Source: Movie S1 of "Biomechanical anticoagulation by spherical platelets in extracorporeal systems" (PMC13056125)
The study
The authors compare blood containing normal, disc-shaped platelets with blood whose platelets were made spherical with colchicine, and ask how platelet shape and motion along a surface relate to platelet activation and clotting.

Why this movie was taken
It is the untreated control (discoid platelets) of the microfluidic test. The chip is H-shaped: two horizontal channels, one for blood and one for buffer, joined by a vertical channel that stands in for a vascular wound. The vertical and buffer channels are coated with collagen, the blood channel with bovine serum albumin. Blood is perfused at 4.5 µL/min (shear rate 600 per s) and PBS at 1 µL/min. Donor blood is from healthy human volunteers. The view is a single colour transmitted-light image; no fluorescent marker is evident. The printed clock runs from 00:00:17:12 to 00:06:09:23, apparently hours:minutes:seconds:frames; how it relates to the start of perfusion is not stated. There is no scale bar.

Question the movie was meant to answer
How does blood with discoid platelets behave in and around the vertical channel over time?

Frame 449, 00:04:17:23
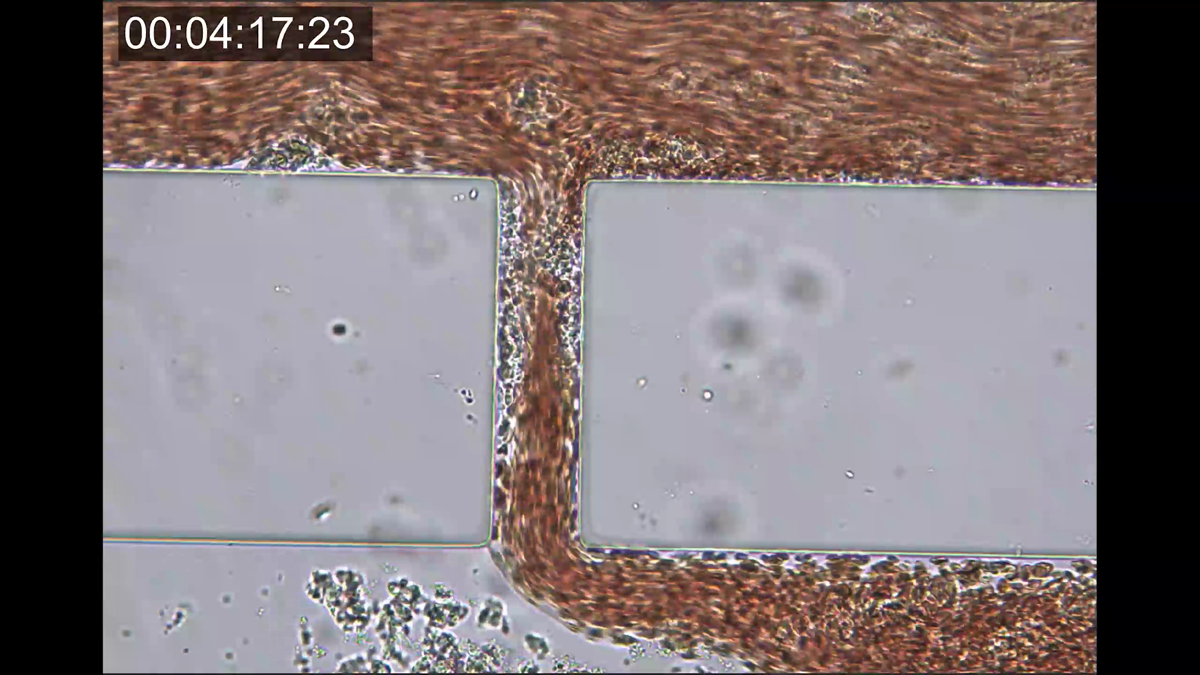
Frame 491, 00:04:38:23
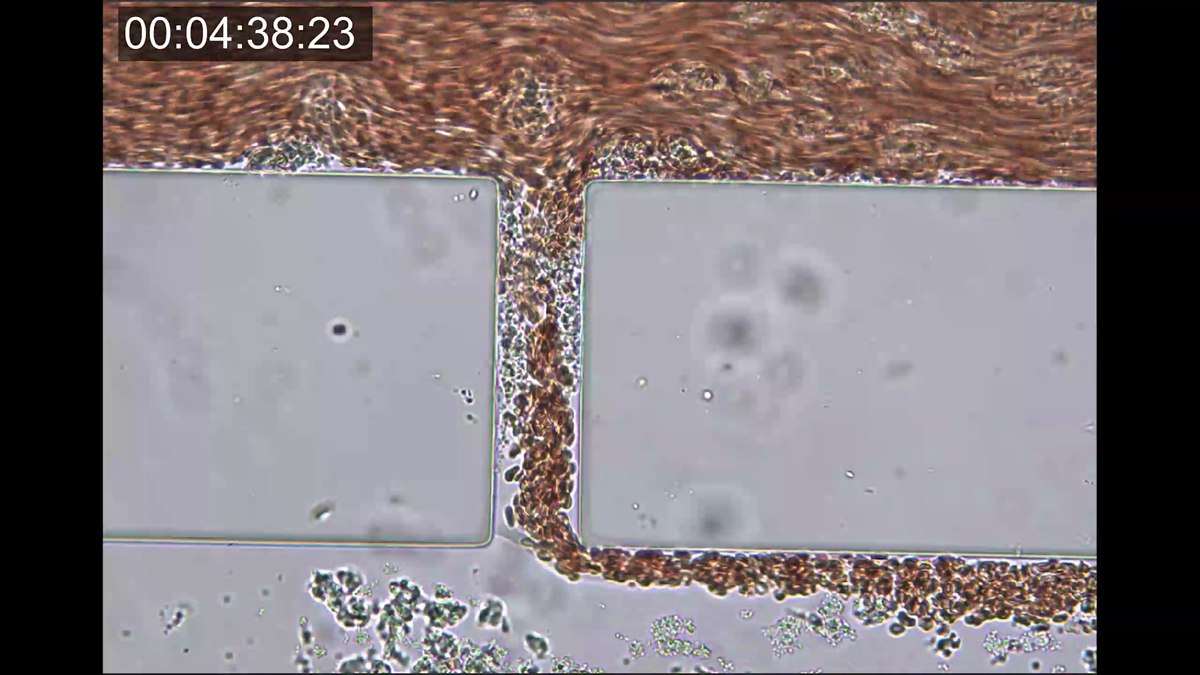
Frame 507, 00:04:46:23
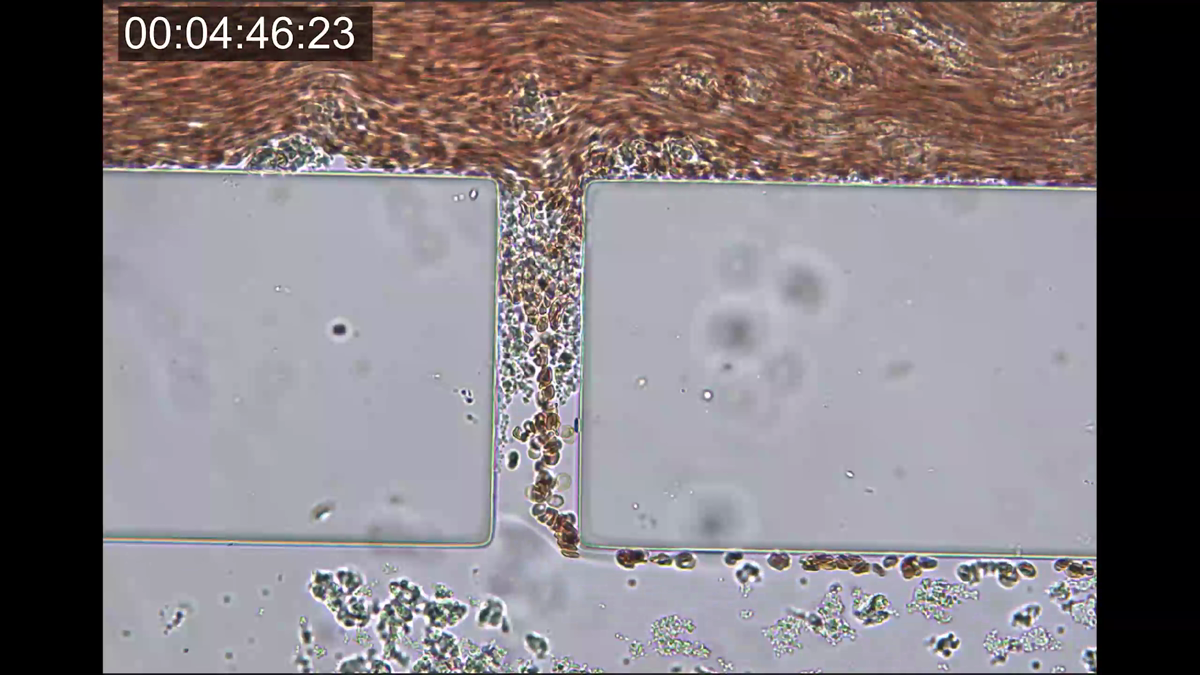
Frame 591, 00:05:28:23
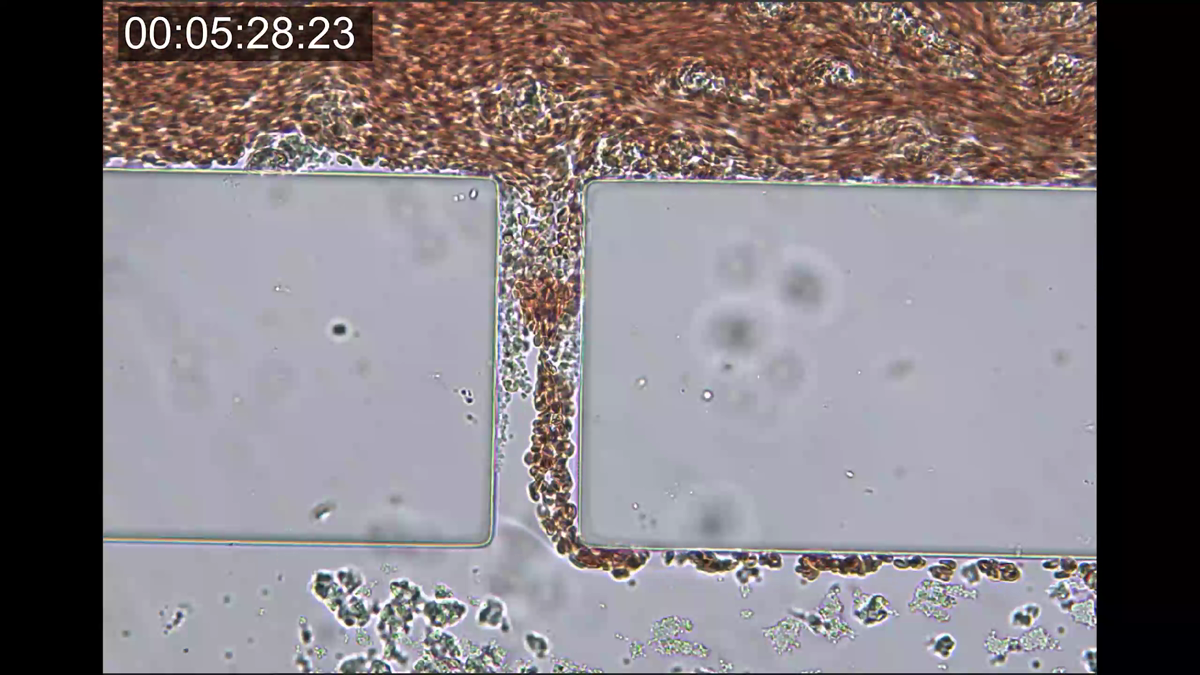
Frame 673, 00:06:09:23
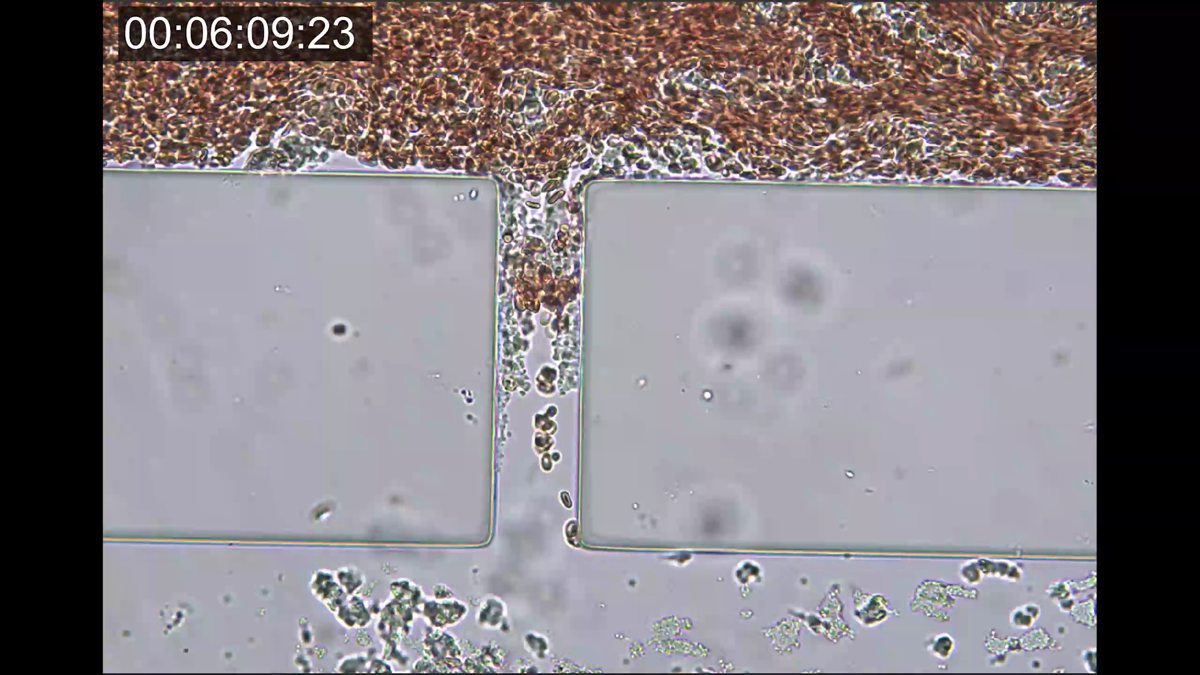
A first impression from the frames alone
The two facing deposits end at the same level, leaving the lower wound nearly bare although it should also carry collagen. Seen: the lining reached about 60% by 0:27 and its thick part still ends there at 6:09. The late-growing opposite deposit ends at almost the same level. Below, one wall carries only a thin tail of fine granules and the other looks nearly clean, yet large clumps occur again in the buffer channel. Two walls with different growth histories sharing one limit suggests a spatial control. Guesses: a coating boundary, depletion of near-wall platelets by the upper deposit, a wake behind it, or soluble agonist falling below a threshold. The thin tail may be platelets that attached but did not recruit others.

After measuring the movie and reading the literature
Clot fills the blood-side part of wound
In one chip the thick platelet clots on the two facing walls of a model wound end at nearly the same depth, about 60% of the way down, but the other clotting chip shows very unequal ends, and clotting mainly near the blood-side entrance is already known for this kind of device.

When buffer clears the lower wound, what the first reader described is there. Thick platelet deposits line both walls of the upper wound. The right one stops abruptly at 0.59 of the wound length; the left thick part thins at about 0.60-0.61 and continues as a sparse granular tail to roughly 0.75-0.8. Below 0.59 the right wall is clean at this resolution. This is one event in one chip.

The inference that a shared spatial control sets both ends is not supported. The shared level fails in the only other movie that clots (0 of 1): in Movie S7, a mixture of normal and spherical platelets, the right deposit ends at about 0.57-0.66 but the left runs to the bottom corner. That meets the first reader's own criterion of unequal positions, although in a different condition. It also shows that the lower wound can carry a thick deposit in this device. The histories are not fully separate either: a thin right-wall lining is visible in the first 27 seconds.

The evidence is not all one way. I first thought both edges were frozen when the wound plugged. A further test spoke against this for the left wall: its thick edge advanced until about frame 273, then stayed at 389-399 px until frame 385 while blood still covered 0.77-0.83 of the buffer channel. The thin left tail meanwhile extended to 466 px. The right thick layer was still advancing, 338 to 378 px at frames 433-481, as blood outflow collapsed. So plugging may have stopped the right edge, but something else stopped the left. Bulge-induced shear, platelet depletion or a local coating defect are untested.

A general coating edge is unlikely. Collagen was filled from the buffer side and held at the blood end, so the whole wound was wetted; a filling fault should spare the top, opposite to what is seen.

What recurs is weaker: most platelet mass lies in the blood-side half in 3 of 3 clotting examples, S1, S7 and the paper's Fig. 2 A4, where platelets fill roughly the upper half and fibrin the lower, without spatial comment. This is known for bleeding chips: the clotFoam paper states that experimental thrombi form mainly at the front of the injury channel.

I conclude that the observation is real, that equal ends are most likely a one-chip coincidence on ordinary entrance-weighted growth (about 55%), and that interest is low. Replicate control chips and a collagen map are the missing tests.

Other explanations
1. Local physical control: the left bulge narrows the lumen, changing shear on the facing wall, so the right deposit forms and ends opposite it (about 15%). For: right layer first thickens at y 290-345 facing the thickest left part; left edge stood still with flow continuing. Against: S7 walls do not match; n=1; no shear measured.
2. Upstream deposit depletes near-wall platelets, or its wake shields the wall (about 15%). For: bare wall lies downstream of the bulk; left edge stalls under flow. Against: in S7 a second thick lobe grew at the lower left corner, downstream of the upper lobe; clumps form in the buffer channel; the thin left tail kept extending to 466 px at frame 381.
3. Coating boundary at 60% (about 12%). For: sharp right edge, clean below, left plateau. Against: collagen enters from the buffer side and Fig. S1C shows it filling the whole wound to a meniscus at the blood end, so a filling or BSA fault should bare the top; the left tail reaches about 0.8; S7's left wall is covered to the bottom. A local defect in this chip is not excluded.
4. Wash-off of lower material (about 2%): no thick layer seen on the lower walls before buffer entry.
5. Drift, focus or display artefact (under 1%): printed registration offsets are zero from frame 145 on.

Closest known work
Nearest: PMC10153289 (clotFoam; opened). For the H-shaped device of Schoeman et al., with collagen and tissue factor in the injury channel, it states that experimental thrombi form primarily at the front of the injury channel, whereas its simulation builds clot nearer the back; the authors suggest missing shear dependence. Same: device type and blood-side localisation. Differs: tissue factor present; no statement about matching ends on facing walls. Schoeman et al. was not found in the open search and was not read. Left as new: only the near-equal ends, seen once and not repeated in S7.
PMC13218622 (opened): bleeding chip and 3D model; shear-dependent binding gives heterogeneous clots; no two-wall limit in the passages read.
PMC11236159 (opened): collagen/tissue-factor bleeding chip, bleeding time; no axial limit in the passages read.
PMC7037340 and PMC4585733 (opened): no relevant axial profile found by the words searched.

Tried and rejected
Freezing of both edges by plugging: came out against for the left wall. Temporal-SD thickness map: rejected, did not separate deposit from moving blood, especially on the right. Persistence of texture: usable on the left, and on the right at 9 px or more; right 4-9 px before about frame 400 is contaminated by wall optics, and after frame 580 stationary red cells count as persistent. Brownness: edge values on the left at frames 433-465 return the start of the scan because red cells pass, and after about frame 480 buffer also reads grey, so those values are not used. Blood-covered area is a proxy, not flow rate. Automatic left thickness includes stand-off granules. Movies S3-S6 and S8 were not opened; by title they show single platelets, simulations and shape recovery.

